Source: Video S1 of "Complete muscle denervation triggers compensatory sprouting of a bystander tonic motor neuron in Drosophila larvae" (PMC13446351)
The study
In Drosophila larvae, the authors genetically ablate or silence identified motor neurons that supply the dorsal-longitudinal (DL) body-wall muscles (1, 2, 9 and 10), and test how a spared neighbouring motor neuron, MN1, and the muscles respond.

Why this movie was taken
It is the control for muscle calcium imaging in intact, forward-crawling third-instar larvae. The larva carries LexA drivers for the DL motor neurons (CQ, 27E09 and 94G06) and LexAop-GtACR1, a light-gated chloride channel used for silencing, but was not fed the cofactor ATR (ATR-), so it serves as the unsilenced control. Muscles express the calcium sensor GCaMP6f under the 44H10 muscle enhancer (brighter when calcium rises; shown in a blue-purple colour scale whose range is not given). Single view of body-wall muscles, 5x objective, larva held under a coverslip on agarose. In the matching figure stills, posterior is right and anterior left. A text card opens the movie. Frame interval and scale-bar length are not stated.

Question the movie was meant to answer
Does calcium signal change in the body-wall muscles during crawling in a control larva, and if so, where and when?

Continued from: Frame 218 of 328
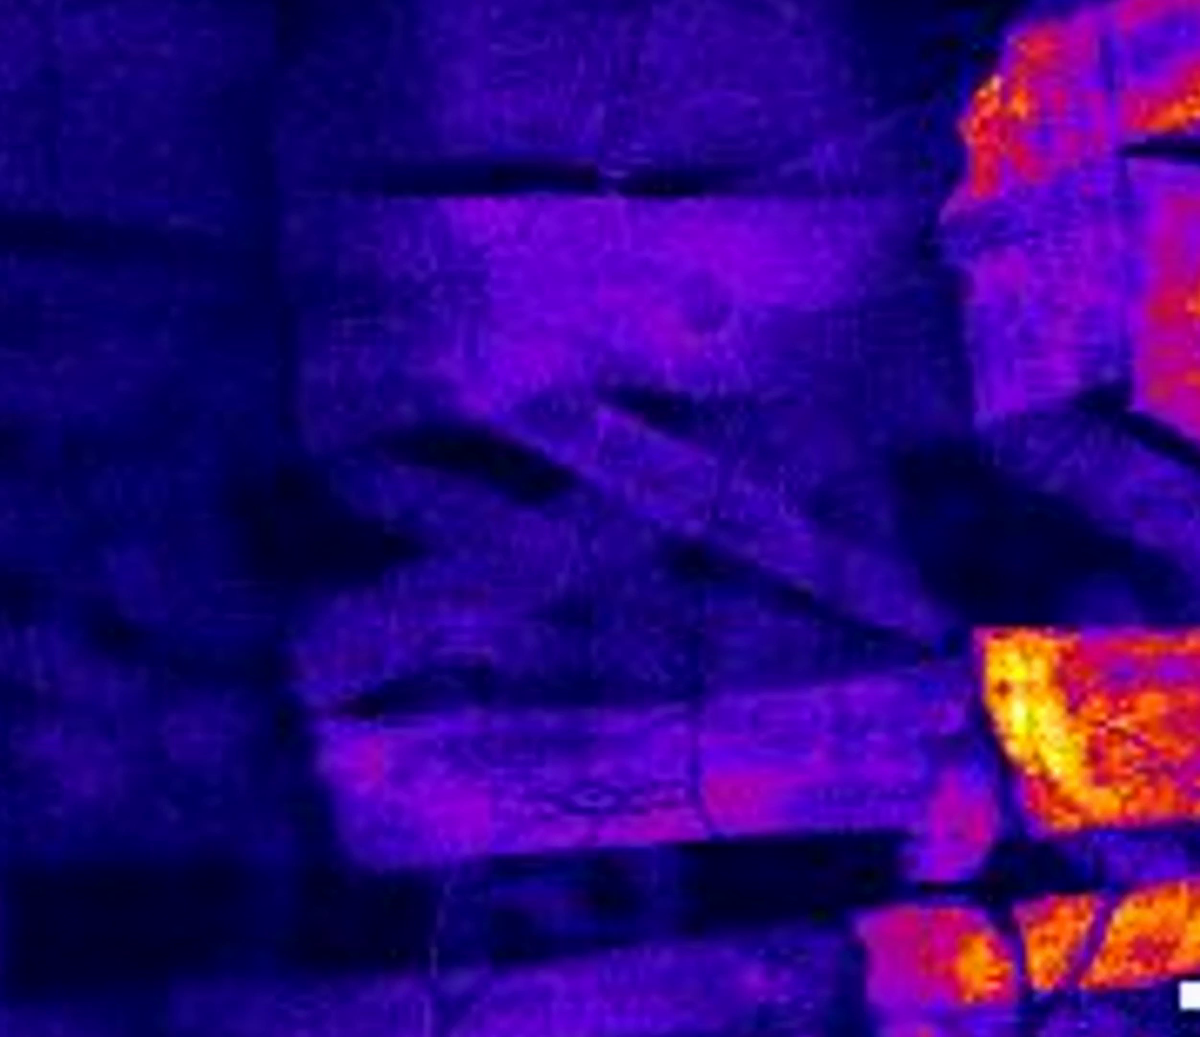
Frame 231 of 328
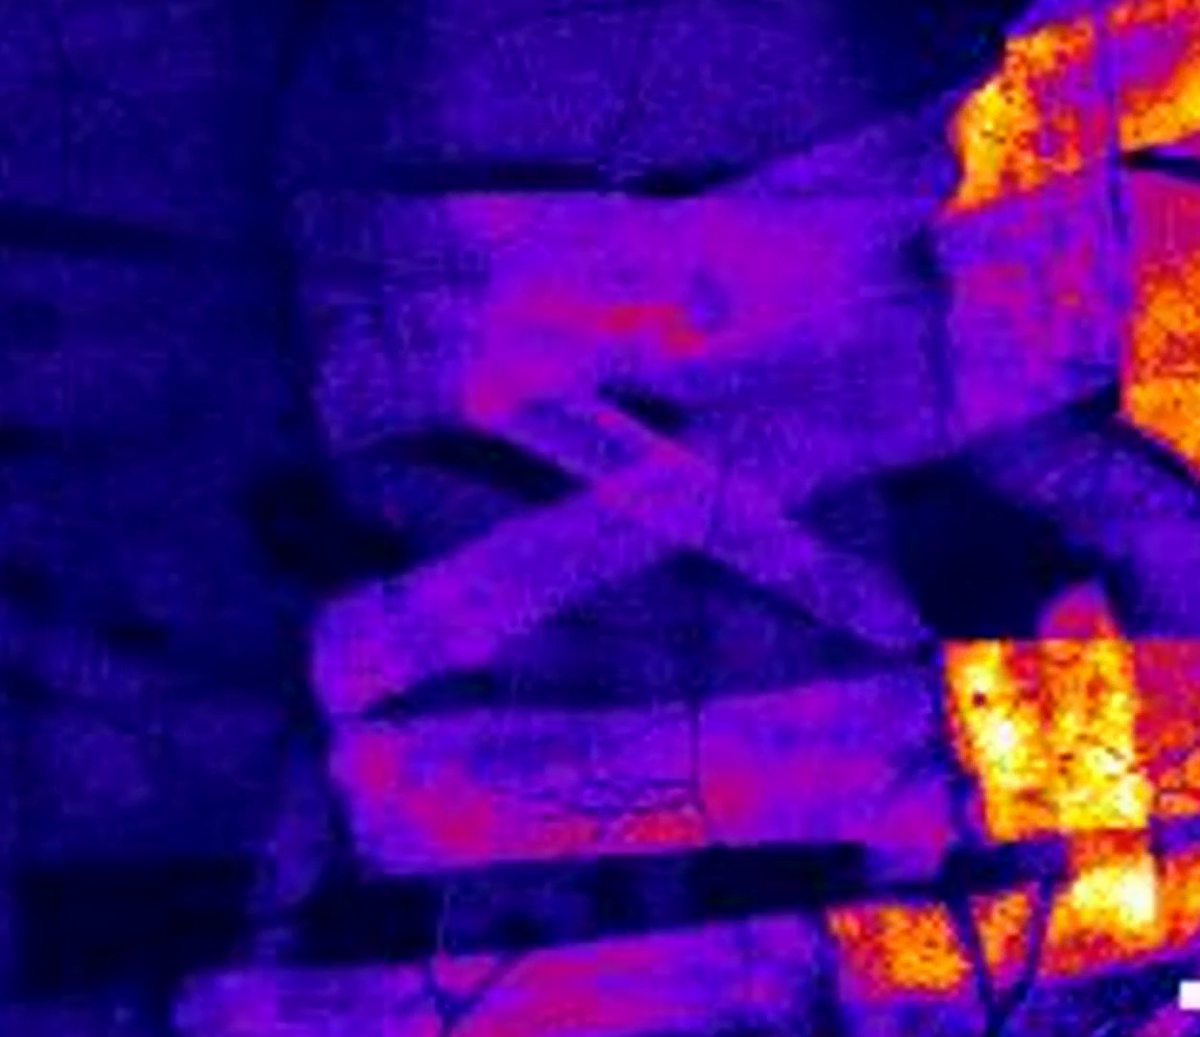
The central segment is now recruited more fully and is beginning to shorten. GCaMP6f rises further in muscle 10, and the added signal has a sloping dorsal edge that follows muscle 2's outline across the rear of muscle 9, so muscles 10 and 2 are both active. A second oblique fibre parallel to muscle 2, probably muscle 3, brightens and forms a cross with the first. The lateral longitudinal fibre (probably muscle 4) and the next longitudinal fibre ventral to it also rise. Where fibres cross, their signals probably add, so the bright crossing need not mark higher calcium. Muscle 9 stays at its resting level except where muscle 2 overlaps it.

Both ends of the segment draw together, by roughly 3% of its length: the shared border moves forward, most clearly at its dorsal and lateral parts, and the far border slightly backward, assuming the figure's orientation. Unlike the earlier drift at constant length, this supports contraction.

In the neighbouring segment, a band running across the lateral longitudinal fibre brightens late. It could be a transverse muscle, which in other larval studies fires after the longitudinals, although its straight edges may be partly artefact. The next segment forward stays dark, so the wave front has not visibly passed beyond the central segment.

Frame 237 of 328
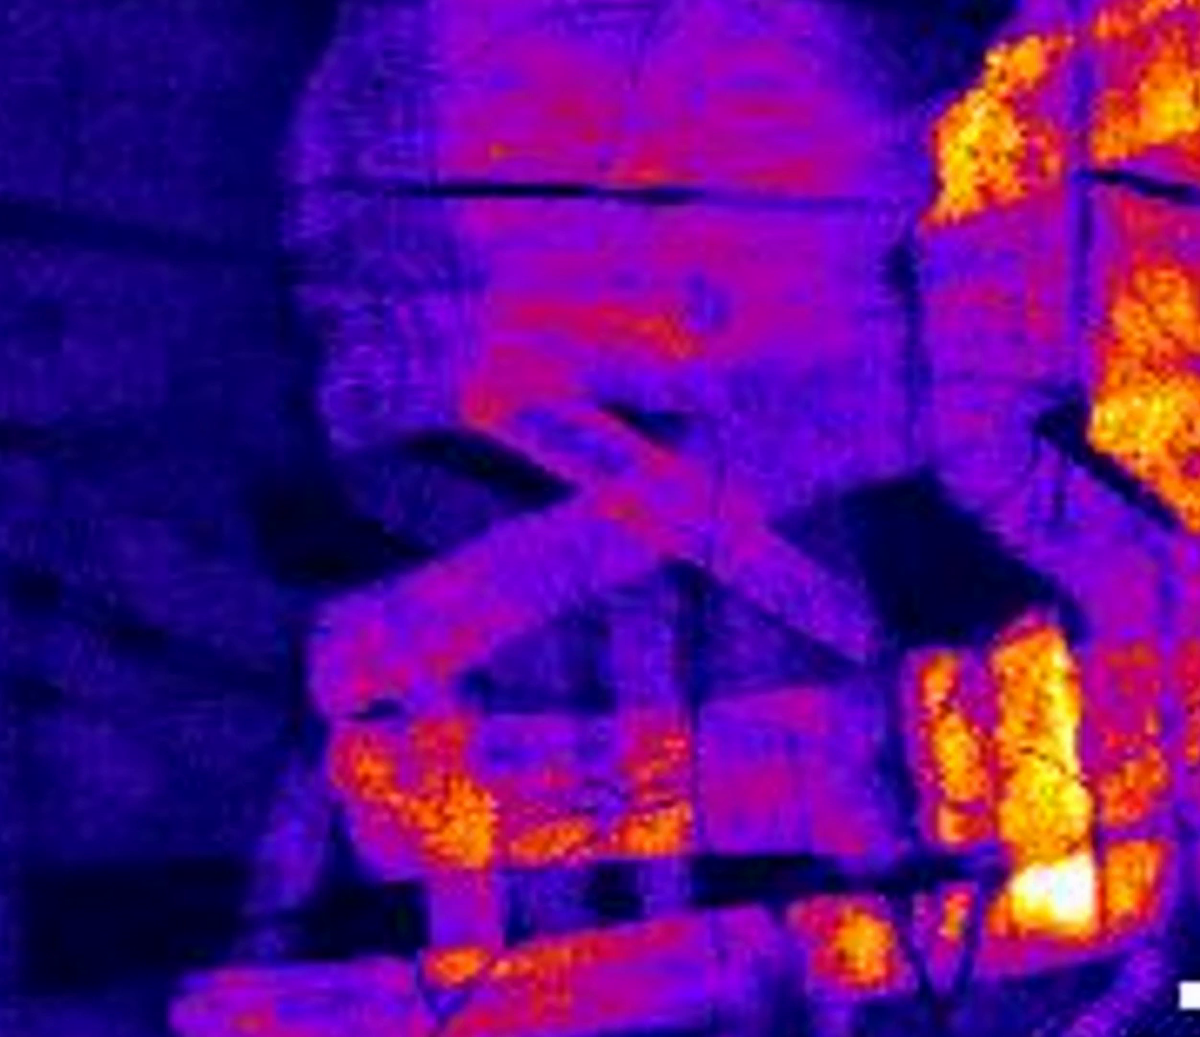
The central segment now has its dorsal-longitudinal group engaged and is shortening further. GCaMP6f in muscle 9 leaps from rest to about muscle 10's level within one camera image. Until then its grain had kept refreshing without any rise, so its delay behind muscle 10, about nine camera images, is real and fits the later recruitment group reported for muscle 9 (PMC6994239). The patch of muscle 9 that lies between the outlines of 1 and 2 brightens as much as the rest, so motor drive has reached 9 itself, although 1 may add elsewhere.

The shared border and the posterior tip of the oblique fibre move forward while the far border stays nearly fixed, and the cleft between 9 and 10 narrows, as expected if the fibres thicken as they shorten.

In both segments, bands crossing the longitudinal fibres resolve, supporting transverse muscles. Their overlap with those fibres probably explains much of the brightest signal. The straight signal edges seen earlier in the neighbouring segment vanish, so those were compression. The next segment forward stays dark, so the front still lies within the central segment.

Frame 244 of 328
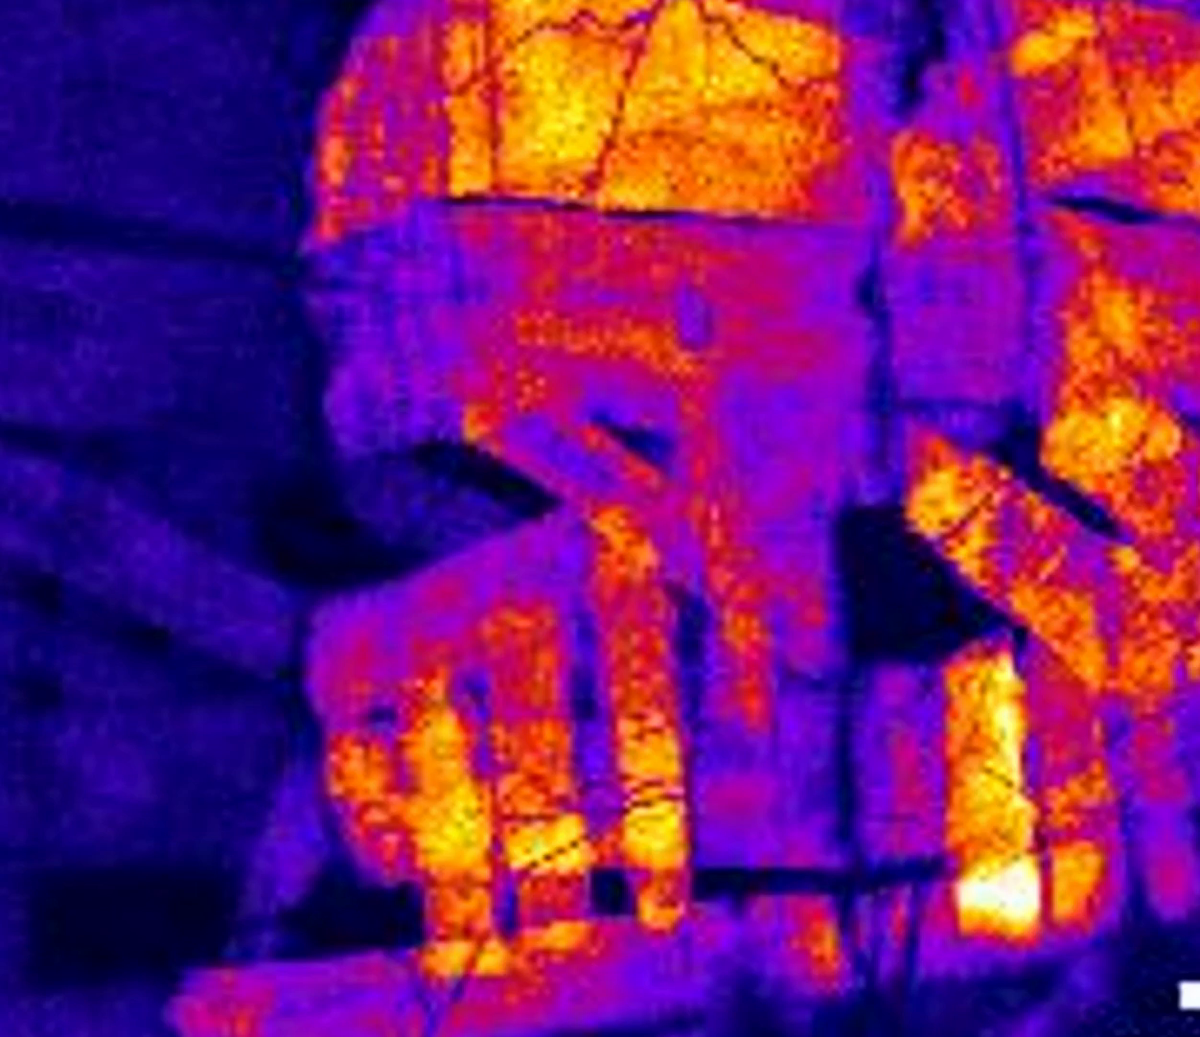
The central segment is now driven more strongly and shortens further. Muscle 9's territory pulls far ahead of muscle 10's, with GCaMP6f high along most of its length, while 10 rises only modestly. That suggests later but stronger drive to 9; muscle 1 may contribute, but the patch of 9 outside muscle 1's outline is about as bright. The thin dark branches over it are probably tracheae silhouetted against active muscle.

The transverse muscles brighten steeply after the longitudinals, matching the later recruitment known from other larval work (PMC6994239). They also glow in gaps between longitudinal fibres, so overlap alone, as I suggested, cannot explain their signal.

The shared border moves clearly forward, and the segment is now about a tenth shorter than at rest. Shortening may concentrate the sensor, but the uneven rises point mainly to calcium.

In the neighbouring segment, the long-dim oblique fibre finally lights up fully, while muscle 9 and a transverse band near the border fade, perhaps starting to relax. Ahead, one oblique fibre is faintly clearer, too weak to call the wave's arrival.

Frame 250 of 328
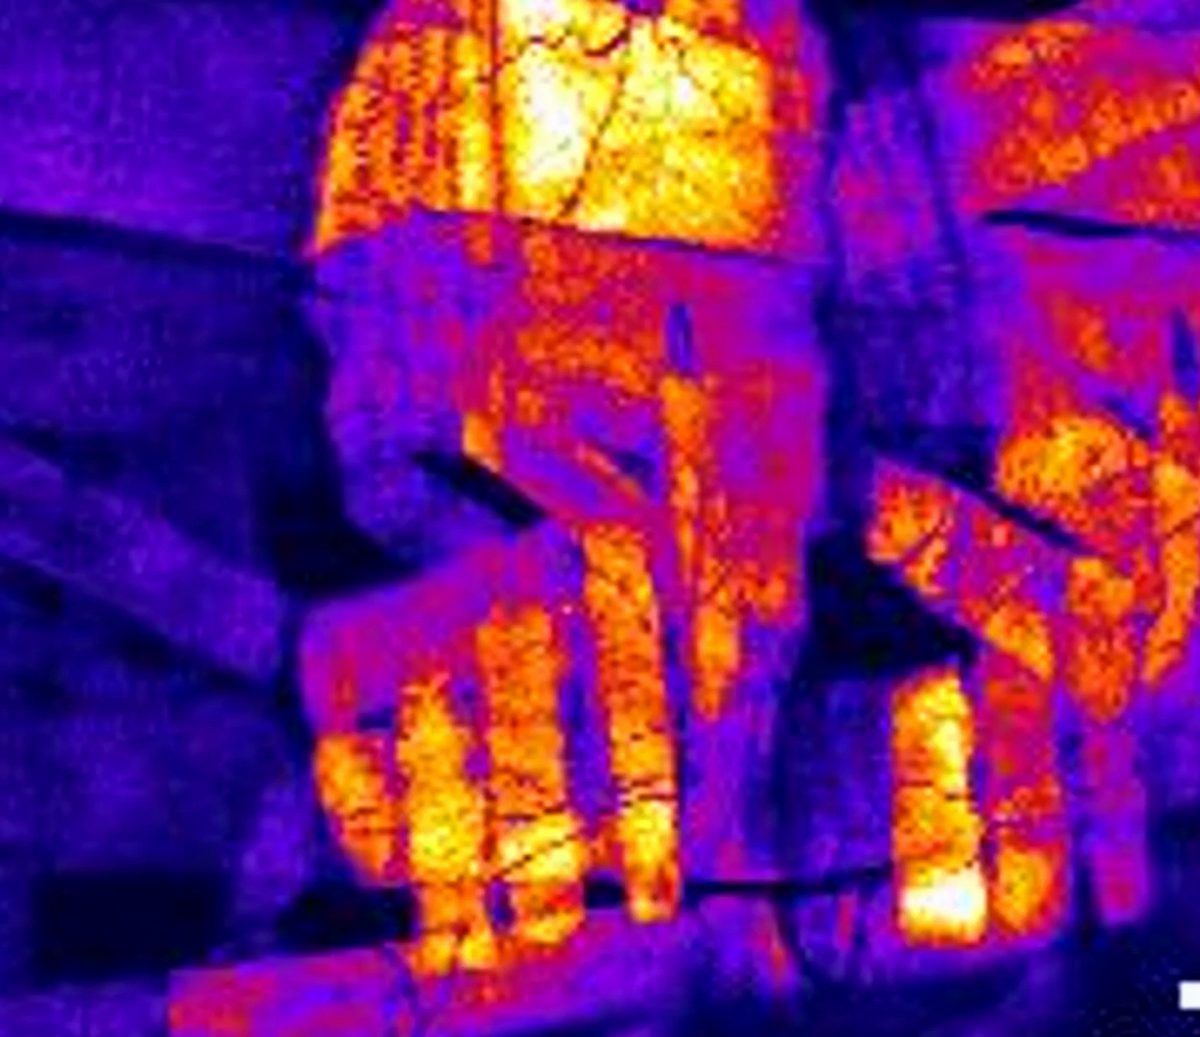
The wave is moving forward: the central segment is near its strongest drive while the longitudinal fibres behind it are switching off. GCaMP6f climbs further across muscle 9's territory, reaching the top of the display scale in places, while muscle 10's rises only modestly. The fibres keep shortening, mostly because the shared border is pulled forward while the far border hardly moves; the segment is now about a fifth shorter than at rest.

In the neighbouring segment, calcium falls in the muscle 9 and 10 positions and in the lateral longitudinal fibre by the border, probably as motor drive ends and calcium is pumped back into stores. The transverse muscles there stay bright, so the two groups differ in offset as well as onset. That segment's visible tissue is carried forward with the border; its far end is out of view, so re-lengthening cannot be judged.

Ahead, the dorsal fibre at the muscle 9 position brightens weakly but broadly and the oblique fibre slightly more, perhaps first recruitment, though light scattered from the active segment could contribute.

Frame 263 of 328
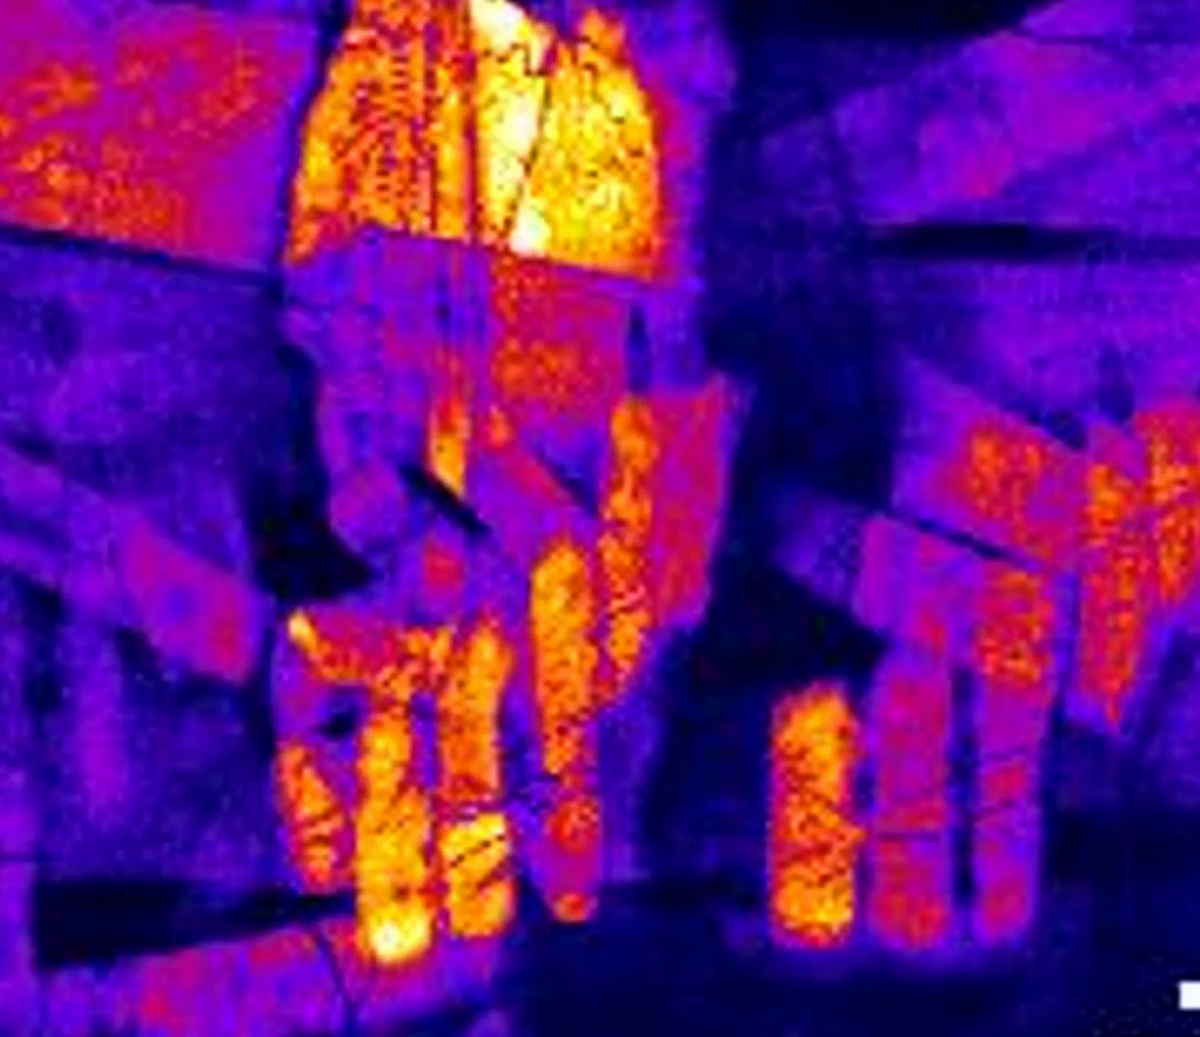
The wave front has now moved into the next segment forward. GCaMP6f there rises over two successive camera images, well above its earlier weak level, across the dorsal fibre at the muscle 9 position and along the end of the oblique fibre nearest the border, making real recruitment more likely than the scattered light I suggested.

The central segment passes its calcium peak. Muscle 9's territory brightens to the top of the scale, then dims, fastest in its posterior part, while the segment shortens to about three quarters of its resting length and holds there, consistent with force outlasting the calcium peak. Its rearmost transverse muscle dims first at the ventral end, while a thin fibre running along the dorsal ends of the transverse muscles lights late.

Behind, muscles 9 and 10 and the long-dim oblique fade. A sloping band matching muscle 1's outline stays brighter than the rest of muscle 9's territory, so muscle 1 is probably active there and switches off later. The transverse muscles now fade too, the one nearest the central segment staying brightest. Gaps between them widen while the central segment's crowd together, the first sign that the rear segment is re-lengthening, probably stretched by its contracting neighbour.

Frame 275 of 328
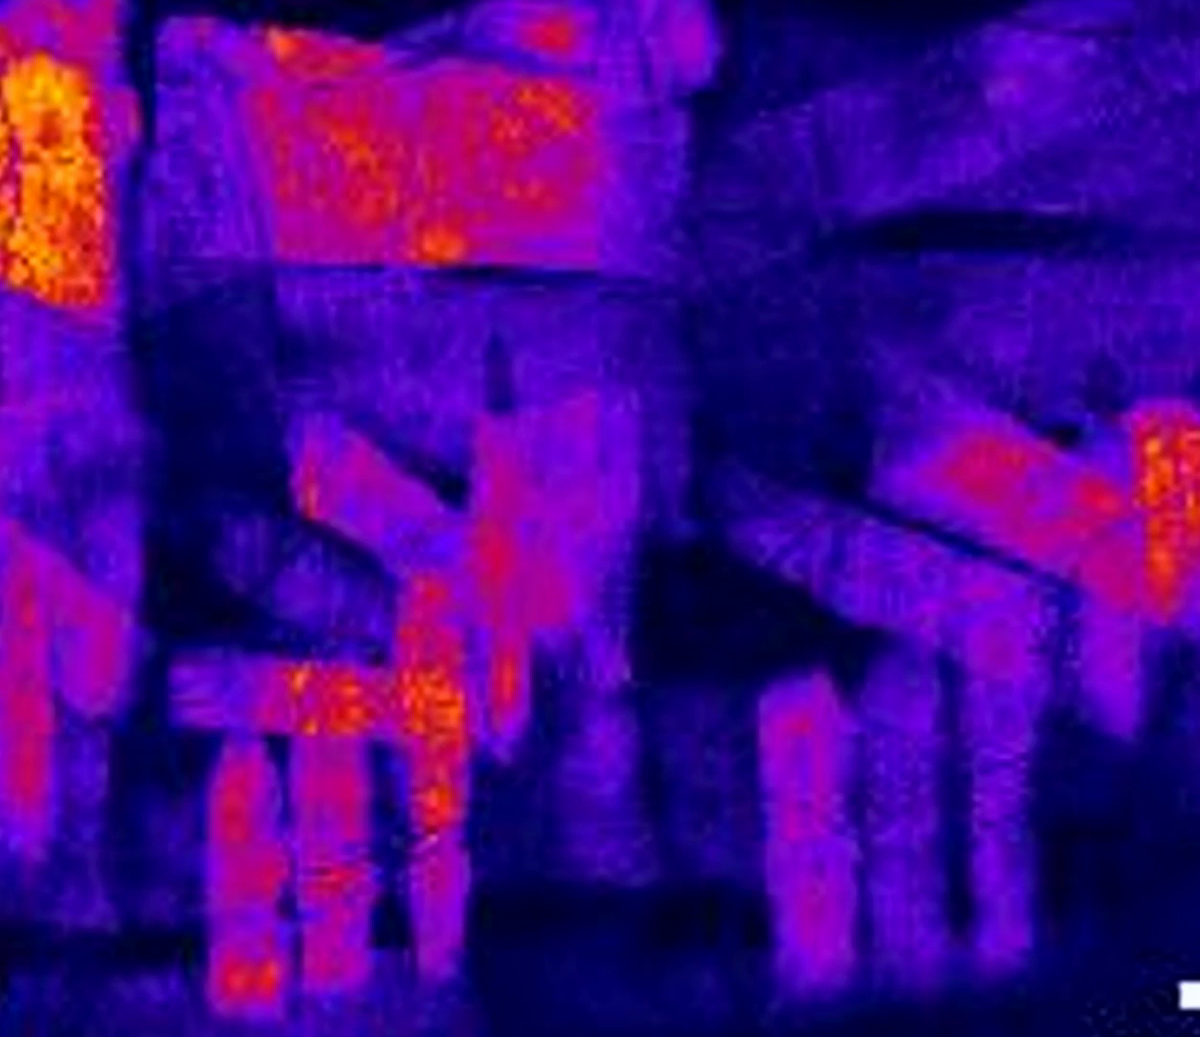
The wave has handed over: the central segment is relaxing and re-lengthening while the next segment forward takes up the drive. There, GCaMP6f becomes high in the muscle 9 position, and a transverse muscle then brightens more weakly, repeating the longitudinal-first order.

In the central segment, muscle 10's territory falls most of the way to its resting level while muscle 9's stays moderately raised. Motor drive is probably ending as calcium is cleared, although lengthening also dilutes the sensor. The posterior part of muscle 9, brightest at the peak, has fallen faster and ends no brighter than the anterior part, which fits a wave that leaves the rear of the fibre first, though uneven thickness could contribute.

The whole segment is carried forward, and it extends because its far border moves farther than the rear one. This fits relaxed fibres being stretched by the contracting segment ahead. Its transverse muscles spread apart and dim but remain above rest, with bright signal where they cross the thin fibre that lit late. Behind, most transverse muscles near the border keep fading.

